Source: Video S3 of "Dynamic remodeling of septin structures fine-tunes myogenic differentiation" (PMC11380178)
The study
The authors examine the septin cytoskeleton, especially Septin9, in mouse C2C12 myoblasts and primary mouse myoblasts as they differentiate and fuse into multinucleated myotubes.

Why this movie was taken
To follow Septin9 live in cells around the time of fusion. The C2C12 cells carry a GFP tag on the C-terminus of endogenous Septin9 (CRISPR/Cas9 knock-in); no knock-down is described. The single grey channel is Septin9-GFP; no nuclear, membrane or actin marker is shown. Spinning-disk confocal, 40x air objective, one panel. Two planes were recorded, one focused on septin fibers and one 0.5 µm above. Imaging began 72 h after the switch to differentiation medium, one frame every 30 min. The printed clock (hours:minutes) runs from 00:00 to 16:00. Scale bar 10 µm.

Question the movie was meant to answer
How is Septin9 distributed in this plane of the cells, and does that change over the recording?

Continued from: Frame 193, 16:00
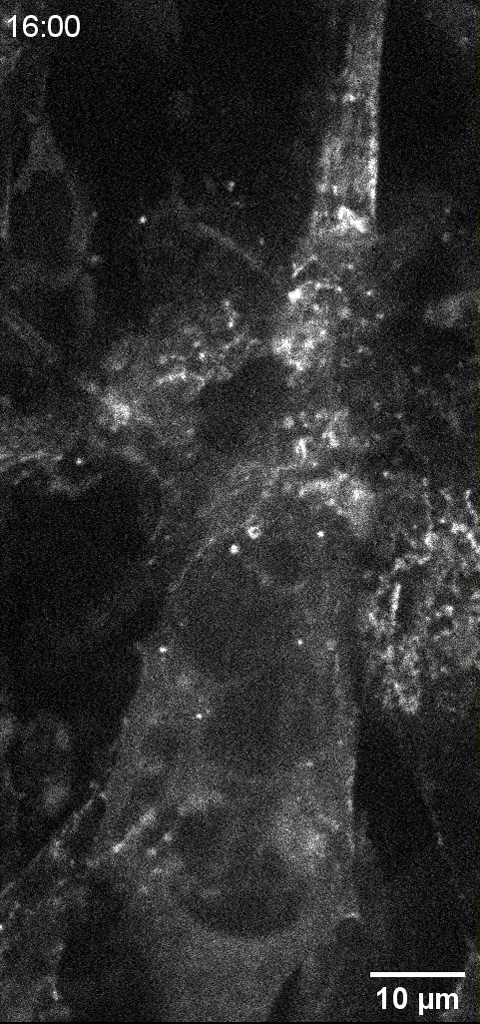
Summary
Septin9 polymerizes with other septins into filaments that, in other cells, bind actin and membrane and stiffen the cortex. These differentiating myoblasts rebuild those assemblies within 30–60 minutes, probably largely from existing complexes. At 00:00, neighbouring cells hold fine mesh, cortical patches or rings. The angular cell forms a filament basket by 01:00, and the ring-bearing lower cell a cortical arc at 02:30. Between 03:30 and 04:00 their boundary disappears and their diffuse Septin9 evens out, so they most likely fuse. Rings spread through the merged body at 04:30, coarsen by 06:00 and leave this plane by 06:30. The body then narrows, with a beaded outline and bright rear bar (08:30), meets a process at its rear by 10:00 and widens from 12:00. A straight line reinforces one flank from 13:00 and thins after 14:30, although the edge holds. From 15:00 three dim ovals, probably nuclei, lie in a row. The companion basal recording shows that filaments persist beneath, turning from crosswise to lengthwise at 07:30–09:00 and growing denser until 16:00.

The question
The movie answers this well for this plane, and better alongside its basal companion. Here Septin9 is mesh, short filaments, cables, rings, cortical lines and diffuse signal, differing between neighbours, and it clearly changes. The lower body shows this best: patches and rings at 00:00, rings and curls at 04:30, a beaded outline and rear bar at 08:30, a flank line at 13:30, and mostly diffuse signal at 16:00. Bright assemblies in its region fall to roughly a tenth here but nearly triple in the basal plane, so the septin has not simply disassembled. The side cell keeps its mesh. The timing links part of this to a probable fusion, but membranes and nuclei are unlabelled, overlap of cells is not excluded, and changing cell height could bring structures in or out of view.

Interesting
1. The dome's diffuse signal falls by more than half as the dimmer partner's roughly doubles, within 30 minutes of 03:30, and the septin-reinforced arc goes with it. Loss of this cortex could help membranes merge, or follow from merger. I am fairly confident of fusion, not of the cause. Mix cells with two cytoplasmic colours, add a membrane marker, and image every minute.

2. Rings up to about 2 µm leave this plane within 30 minutes after 06:00. They could be curled filaments freed from actin, or vesicle coats. I am confident they are short-lived here, not what they are. Take fast z-stacks with actin and endosome markers, and use electron microscopy.

3. As the merged body lengthens, its basal filaments turn by roughly 60° and multiply, while the plane above empties; the flank line nearly 30 µm long at 14:00 is a late exception. Septins may follow actin stress fibres that align under tension. The turn is clear; the mechanism is a guess. Image Septin9 with actin, and inhibit myosin before 07:30.

